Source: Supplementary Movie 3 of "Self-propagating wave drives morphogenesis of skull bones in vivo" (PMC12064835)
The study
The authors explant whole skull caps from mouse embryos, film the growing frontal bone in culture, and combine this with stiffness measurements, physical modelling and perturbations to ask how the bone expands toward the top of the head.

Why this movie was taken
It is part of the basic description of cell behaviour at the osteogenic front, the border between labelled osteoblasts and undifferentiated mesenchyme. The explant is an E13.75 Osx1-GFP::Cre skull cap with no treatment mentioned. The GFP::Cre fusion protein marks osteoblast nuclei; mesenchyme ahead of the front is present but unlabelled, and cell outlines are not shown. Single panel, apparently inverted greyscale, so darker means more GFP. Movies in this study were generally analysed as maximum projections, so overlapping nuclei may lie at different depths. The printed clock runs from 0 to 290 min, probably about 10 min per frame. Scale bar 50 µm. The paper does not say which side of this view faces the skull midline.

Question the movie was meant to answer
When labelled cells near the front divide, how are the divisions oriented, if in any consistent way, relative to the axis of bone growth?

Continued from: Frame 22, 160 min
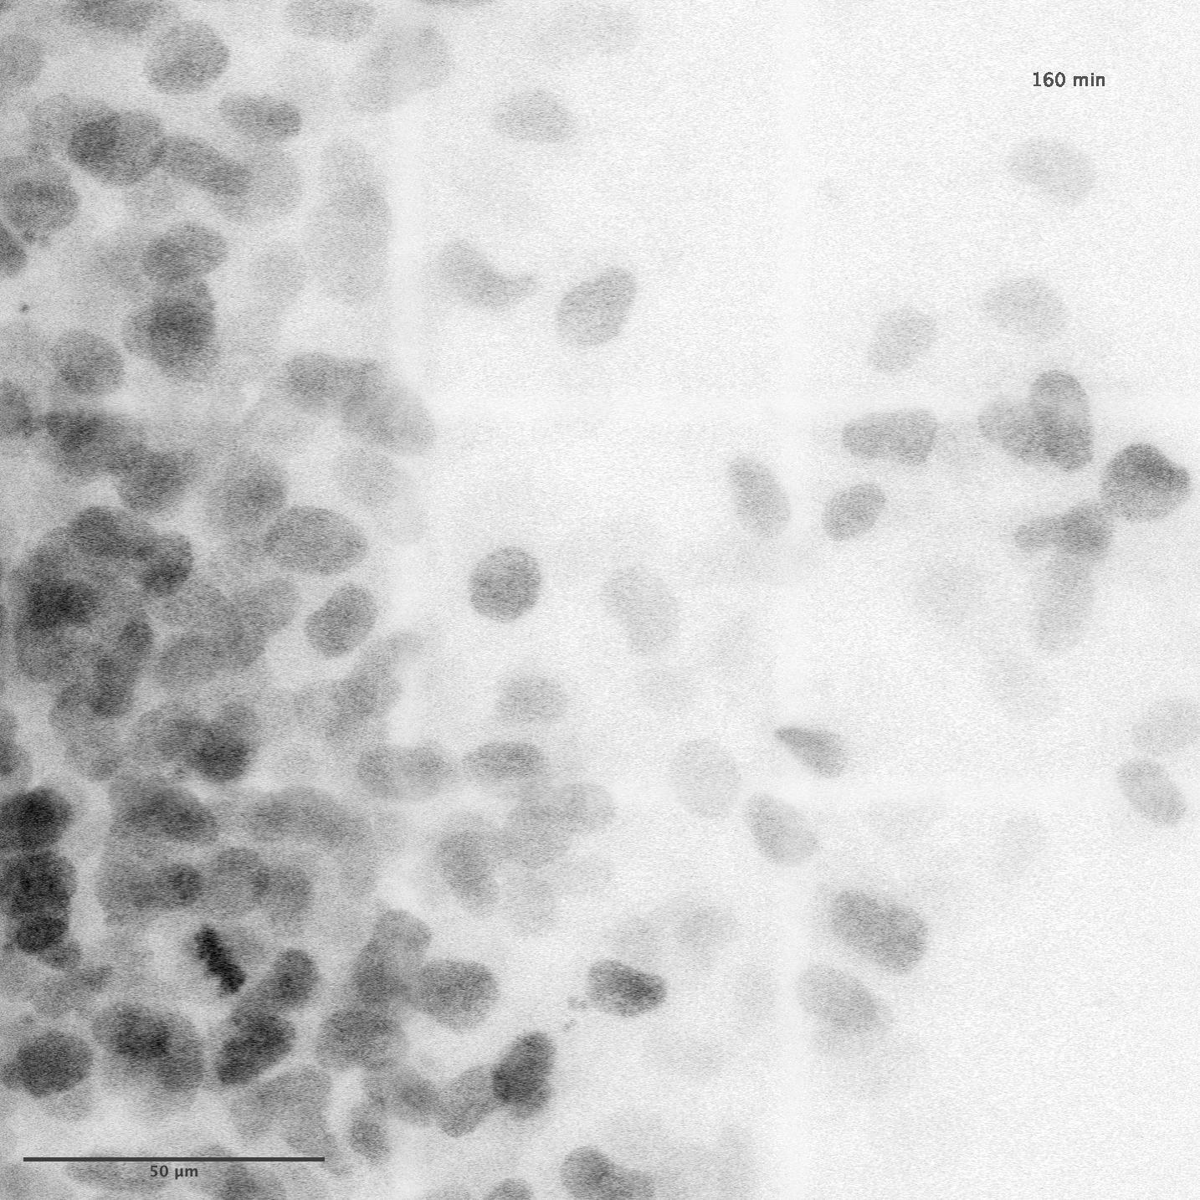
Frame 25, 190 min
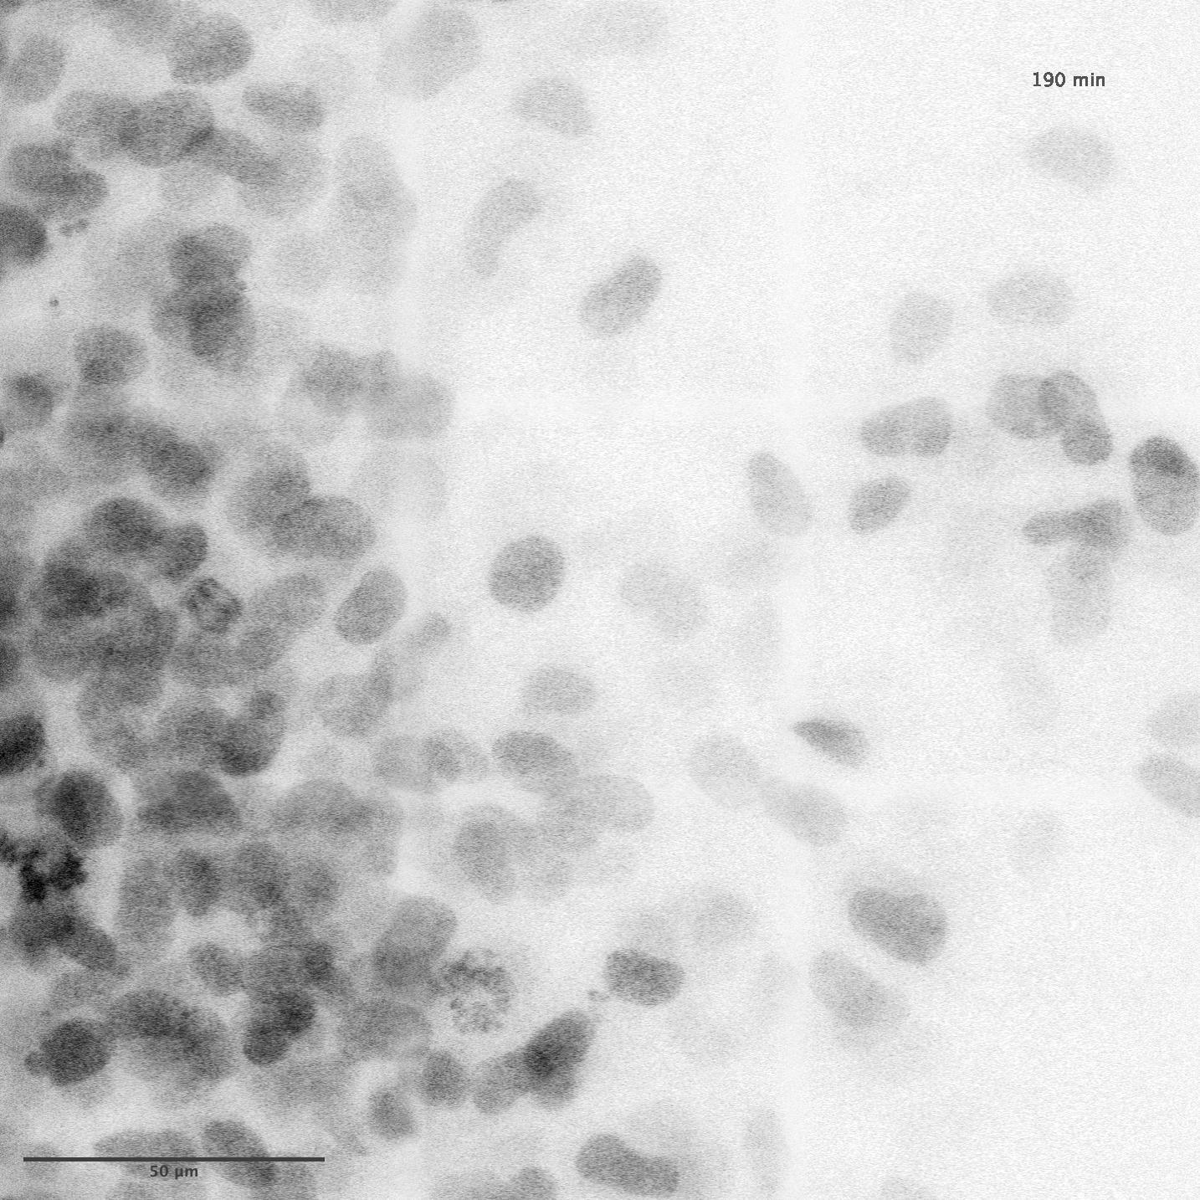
The osteoblast in the dense region finished chromosome separation as its plate predicted. By 170 min its chromatin had parted into two ragged sets about 13 µm apart, roughly 35° off the presumed growth axis, so the spindle did not visibly correct its tilt. By 190 min the sets had blurred as their chromatin decondensed. All eight resolved divisions now lie nearer the growth axis than its perpendicular, though this one only loosely.

Three more Osterix-positive cells have entered mitosis. One deep in the dense region went from granular at 180 min to dark clumps. One at its leading border now has a ring of separate chromosome clumps about 12 µm wide, probably arranged around a forming spindle. The third, granular by 170 min and clumped by 180 min, is a compact ring about 8 µm wide. It may be a chromosome plate seen obliquely or face-on, so its division axis cannot be read yet.

Most nuclei and the fragments moved another 3–5 µm toward the sparse side. One curved sparse-zone nucleus also turned sharply, probably from local cell shape change.

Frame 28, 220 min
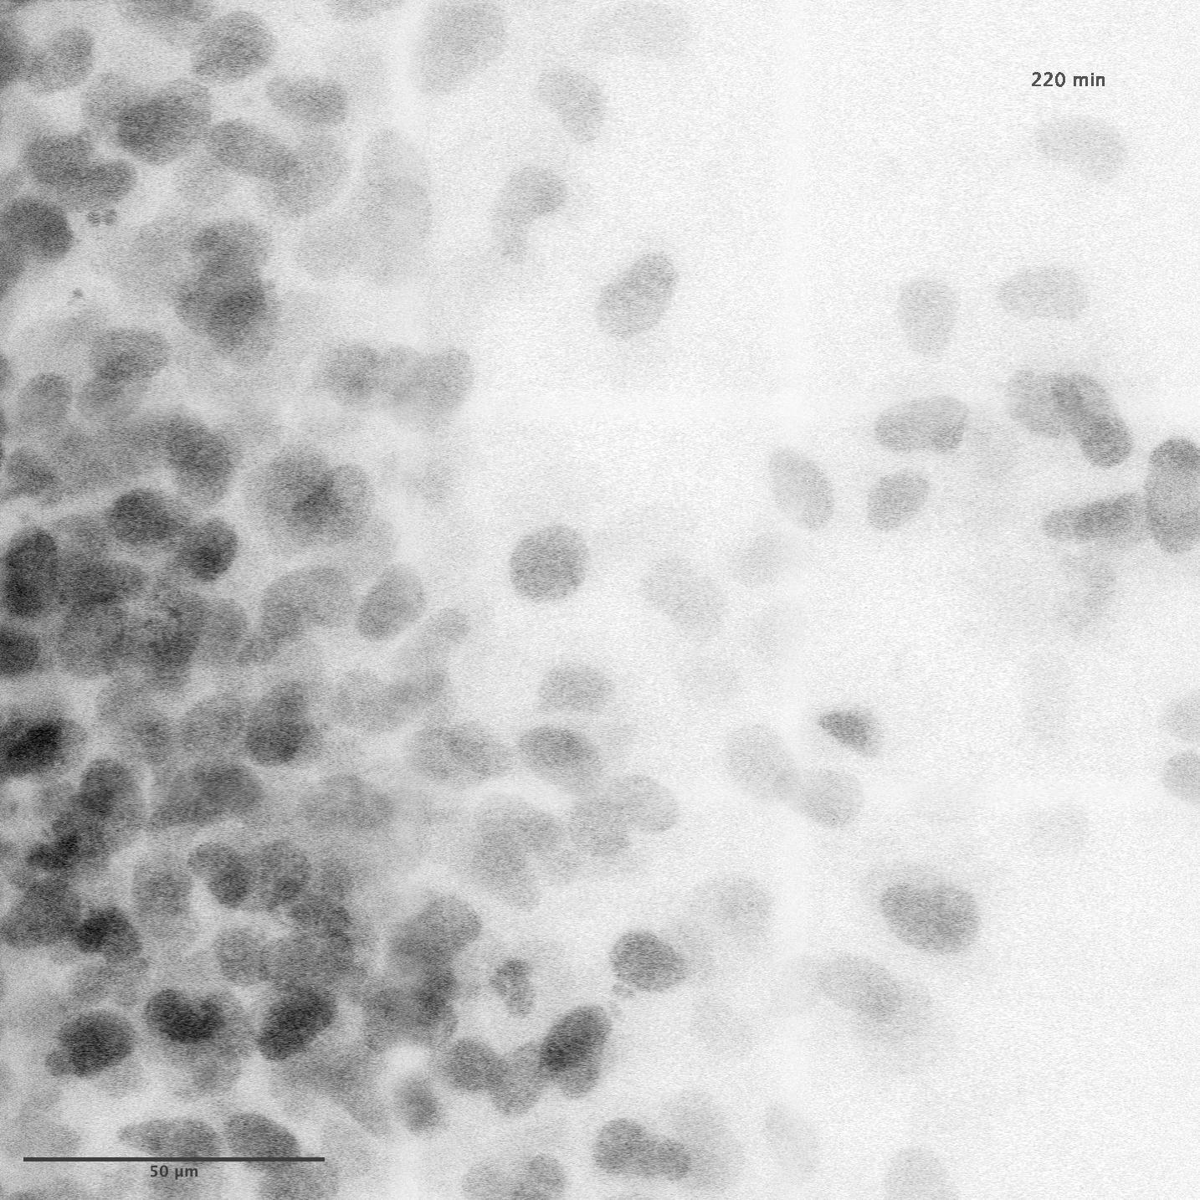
The Osterix-positive cell at the leading border of the dense region has divided almost exactly along the presumed growth axis. Its chromosome ring became a transverse plate by 200 min and two parallel bars about 11 µm apart by 210 min. Its daughter chromatin is now blurring as it decondenses. That makes nine resolved divisions nearer the axis than its perpendicular.

Two dense-region cells may break that pattern. In the deeper one, chromatin formed two dark bars by 200 min, now about 15 µm apart and roughly 55–60° off the axis. However, they were not parallel and overlap other nuclei, so calling them sisters is only probable.

The small ring gave way at 200 min to a narrow bar ahead of it and a dark crescent behind it, overlapping a neighbouring nucleus. They lay about 15 µm apart, roughly 50° off the axis, with the ring's former position between them, so they are probably its two daughter sets. Both then faded into surrounding nuclei.

Dense-region nuclei and fragments advanced about 4–5 µm, whereas several far ahead moved only 2–3 µm, so spacing changed slightly on top of bulk transport.

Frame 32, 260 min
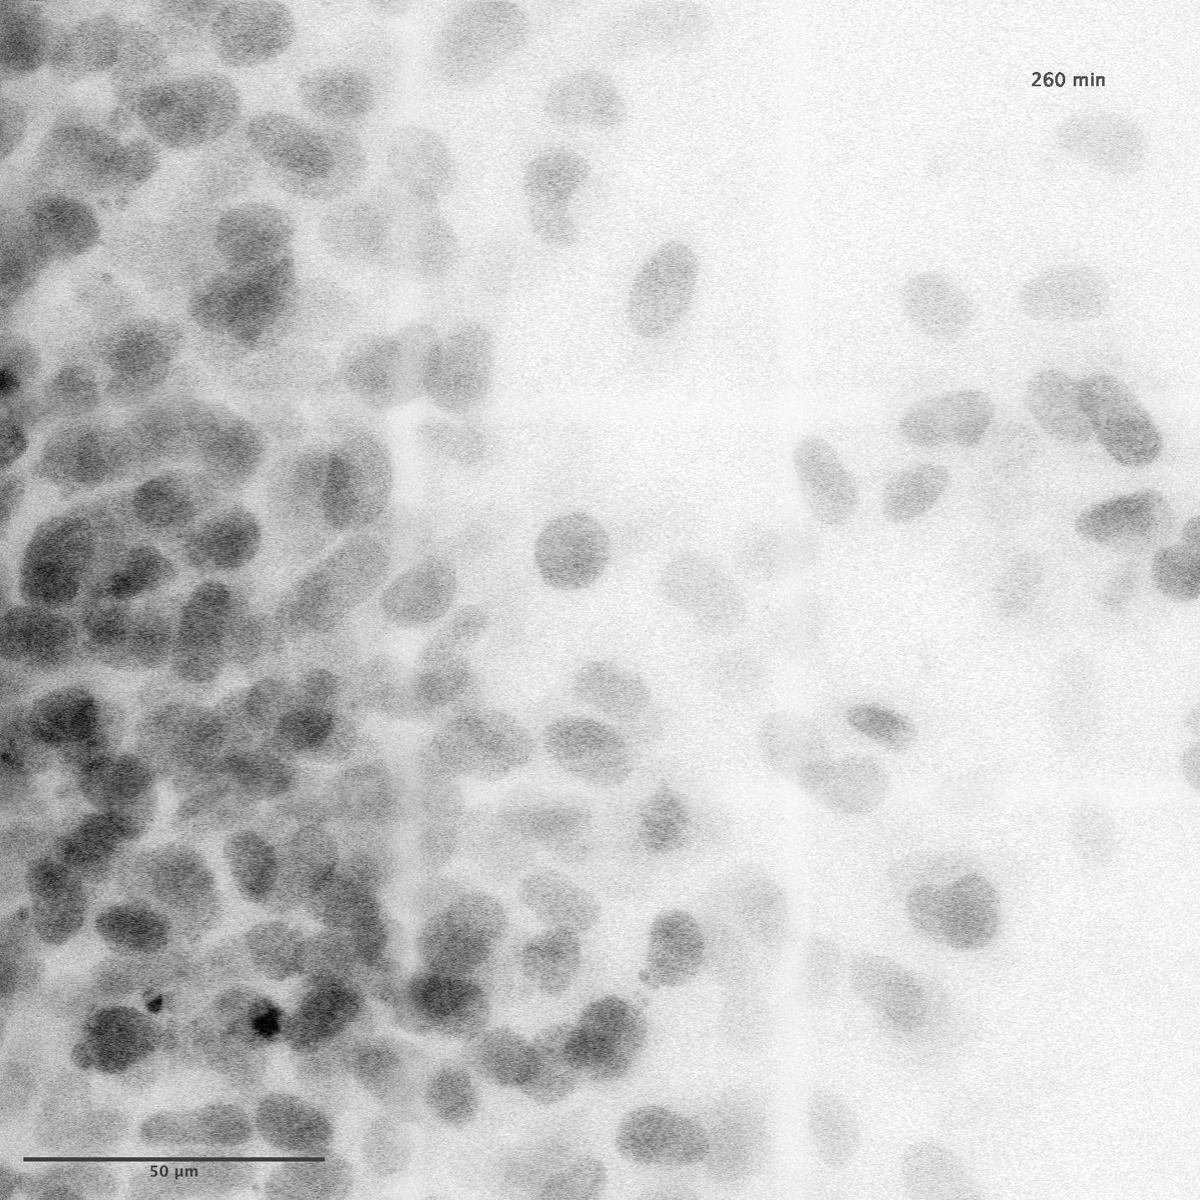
Labelled cells now divide along the front as well as across it. A faint cell at the leading edge of the dense region was condensing at 220 min, formed a plate lying along the presumed growth axis at 230 min, and by 240 min had separated two parallel bars about 18 µm apart, roughly 85° off that axis. Both have since broadened as their chromatin decondenses. This is the first clearly resolved division across the axis, so the bias is not a strict rule.

Far into the sparse zone, another faint cell formed a transverse plate at 240 min and separated two bars about 16 µm apart at 250 min, within about 10° of the axis. In the dense region, a chromosome ring gave way at 250 min to two non-parallel bars about 25° off axis, a less certain pairing. Eleven divisions now favour the axis, against one clear and two probable exceptions. Ahead of the dense region, another cell's chromosomes form a ragged, roughly transverse mass, its outcome open.

A lobed dense-region nucleus split by 230 min into unequal pieces that kept compacting while moving about 19 µm apart. Its cell is probably undergoing apoptosis, its chromatin collapsing and fragmenting, although an abnormal mitosis is possible; I do not count it. Most nuclei again moved about 4 µm toward the sparse side.

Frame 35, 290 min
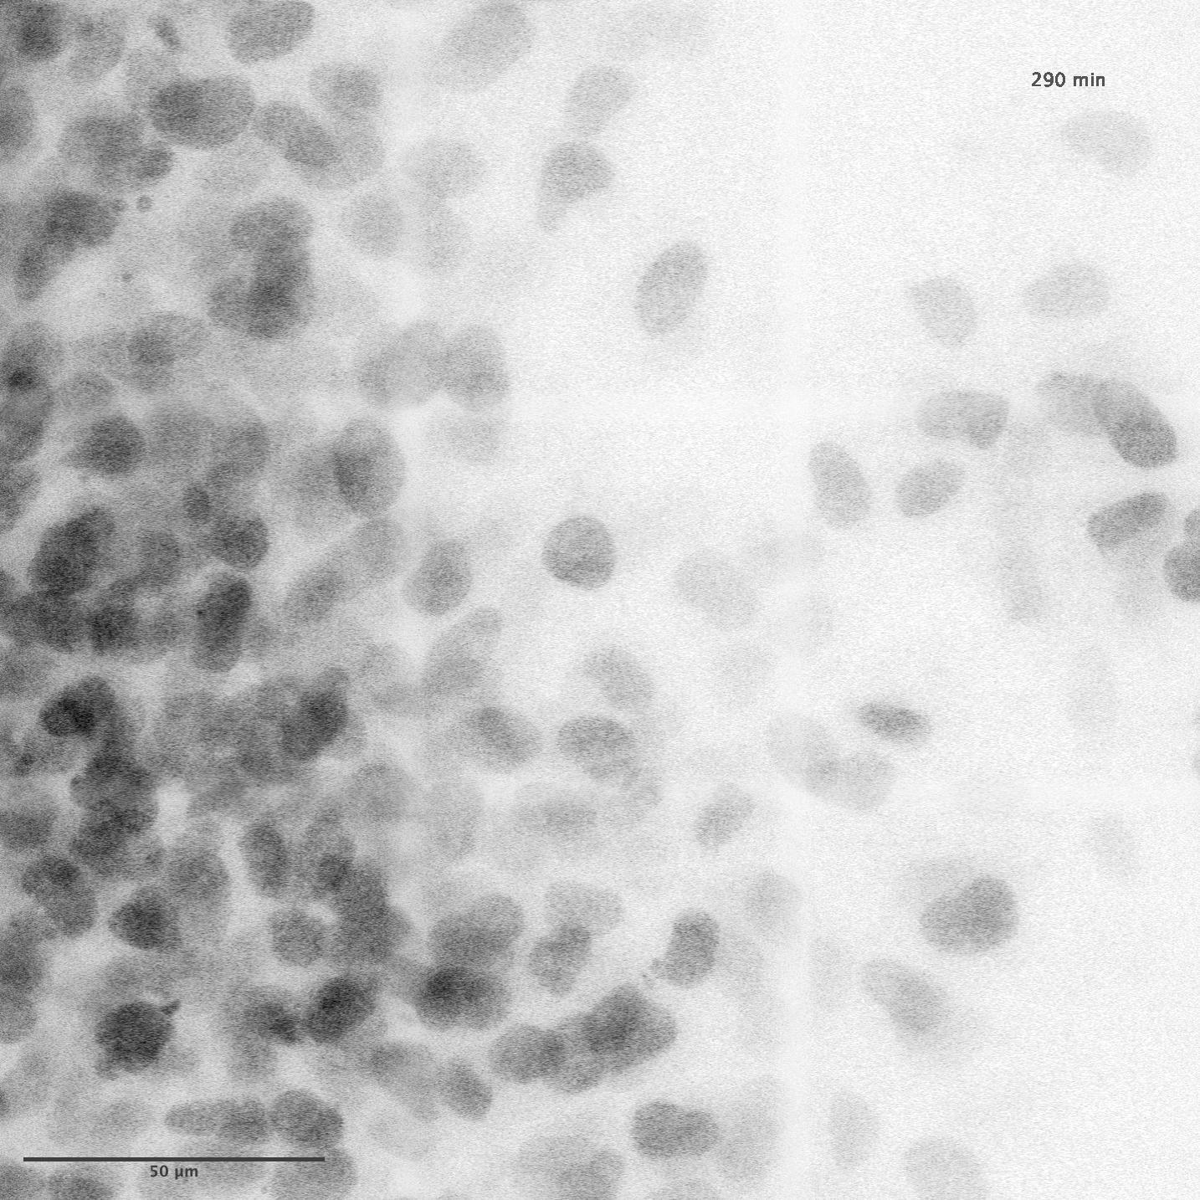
The Osterix-positive cell just ahead of the dense region has divided almost exactly along the presumed growth axis. Its ragged chromosome mass became two sets about 18 µm apart by 270 min, within roughly 10° of that axis. Both daughters' chromatin is now decondensing: the leading one is a small oval nucleus, and the trailing one is fainter and lies against neighbouring nuclei. The final count is twelve divisions nearer the axis than its perpendicular, one of them a less certain pairing, against one clear and two probable exceptions. This supports a bias, but cannot show whether tissue tension, cell shape or another cue sets it. One further dense-region cell has its chromatin in a compact bar at 290 min, without a visible partner.

The presumed apoptotic cell's largest chromatin mass lost its compact form from 270 min, probably through further degradation or engulfment by neighbours, while a small dense piece still lies against a neighbouring nucleus. That nucleus is large, dark and coarsely granular with a ragged edge, possibly entering mitosis, although damage is possible.

Nuclei advanced only about 1–3 µm, somewhat more slowly than before; front movement and explant drift remain inseparable.

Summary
The growing frontal bone has a loose leading border, where mesenchymal cells that have activated Osterix become osteoblasts. The GFP::Cre marker shows crowded labelled nuclei thinning into scattered, often fainter ones. Labelled cells kept proliferating on both sides of this border. Chromosomes condensed, formed plates and separated, usually over 20–40 min, with resolved divisions at about 30, 50, 100, 110, 170, 210, 240, 250 and 270 min. Daughter chromatin then decondensed, adding Osterix-positive cells.

The population also moved toward the sparse side. One round nucleus just ahead of the dense region travelled about 42 µm by 290 min, slowing from roughly 0.2 to 0.08 µm/min. Distant nuclei and dead-cell fragments moved similarly, so much of the motion is passive transport; front advance and explant drift cannot be separated. Spacing changed locally, and some nuclei bent or turned, but widespread neighbour exchange was not shown. A dense-region cell probably underwent apoptosis from 230 min. Recruitment of unlabelled mesenchyme and matrix deposition were not directly visible.

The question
The movie answers this partly. Labelled cells tended to divide along the presumed growth axis, so daughters separated front to back. Twelve resolved divisions, one with uncertain pairing, lay within about 40° of that axis, several within 10°. One clear division at the edge of the dense region (230–240 min) was nearly perpendicular, about 85° off, and two probable dense-region divisions (200–220 min) were about 50–60° off. The clearest evidence for the bias is at 20–30, 90–100, 200–210 and 240–250 min; the tilted plate at 160 min predicted its 170 min separation.

The bias is therefore real in this sample but not strict: twelve of fifteen pairs. The sample is one explant, measured in projection, with several chromatin bars left unpaired. The axis is inferred; nuclear density and bulk motion suggest it could be tilted by up to about 20°, which changes individual angles but not which divisions fall nearer to it. The cause and contribution to expansion remain untested.

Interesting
1. Labelled cells compacted slightly. The round nucleus just ahead of the dense region moved about 42 µm, against 34–36 µm for several nuclei ahead, which rigid drift cannot explain. Cells behind may push against resisting mesenchyme. Confidence is low to moderate, from few tracks; in another movie of this study (Supplementary Movie 4), the most forward tracked nucleus instead moved farther than those behind. Three-dimensional tracking with labelled mesenchyme and fixed landmarks, with and without blocked proliferation, would test this.

2. Nuclear orientation may not set division orientation. One sparse-zone nucleus, initially elongated along the growth axis, lay nearly across it by 160–290 min, while most divisions favoured the axis. In the fly embryonic epithelium, stress can reorient division at metaphase and override interphase cell elongation (PMC11165716). Confidence is low to moderate, since cell outlines are missing. Membrane and spindle labels, combined with laser cuts or altered tension, could separate shape from stress cues.

3. Dead-cell debris may clear unevenly. Fragments present at 0 min persisted throughout, whereas the main chromatin mass of the presumed apoptotic cell lost its compact form within about an hour, leaving one small dense piece at 290 min. Local phagocytosis may differ, though GFP may simply quench. Confidence is low; caspase, lysosome and macrophage reporters would help.

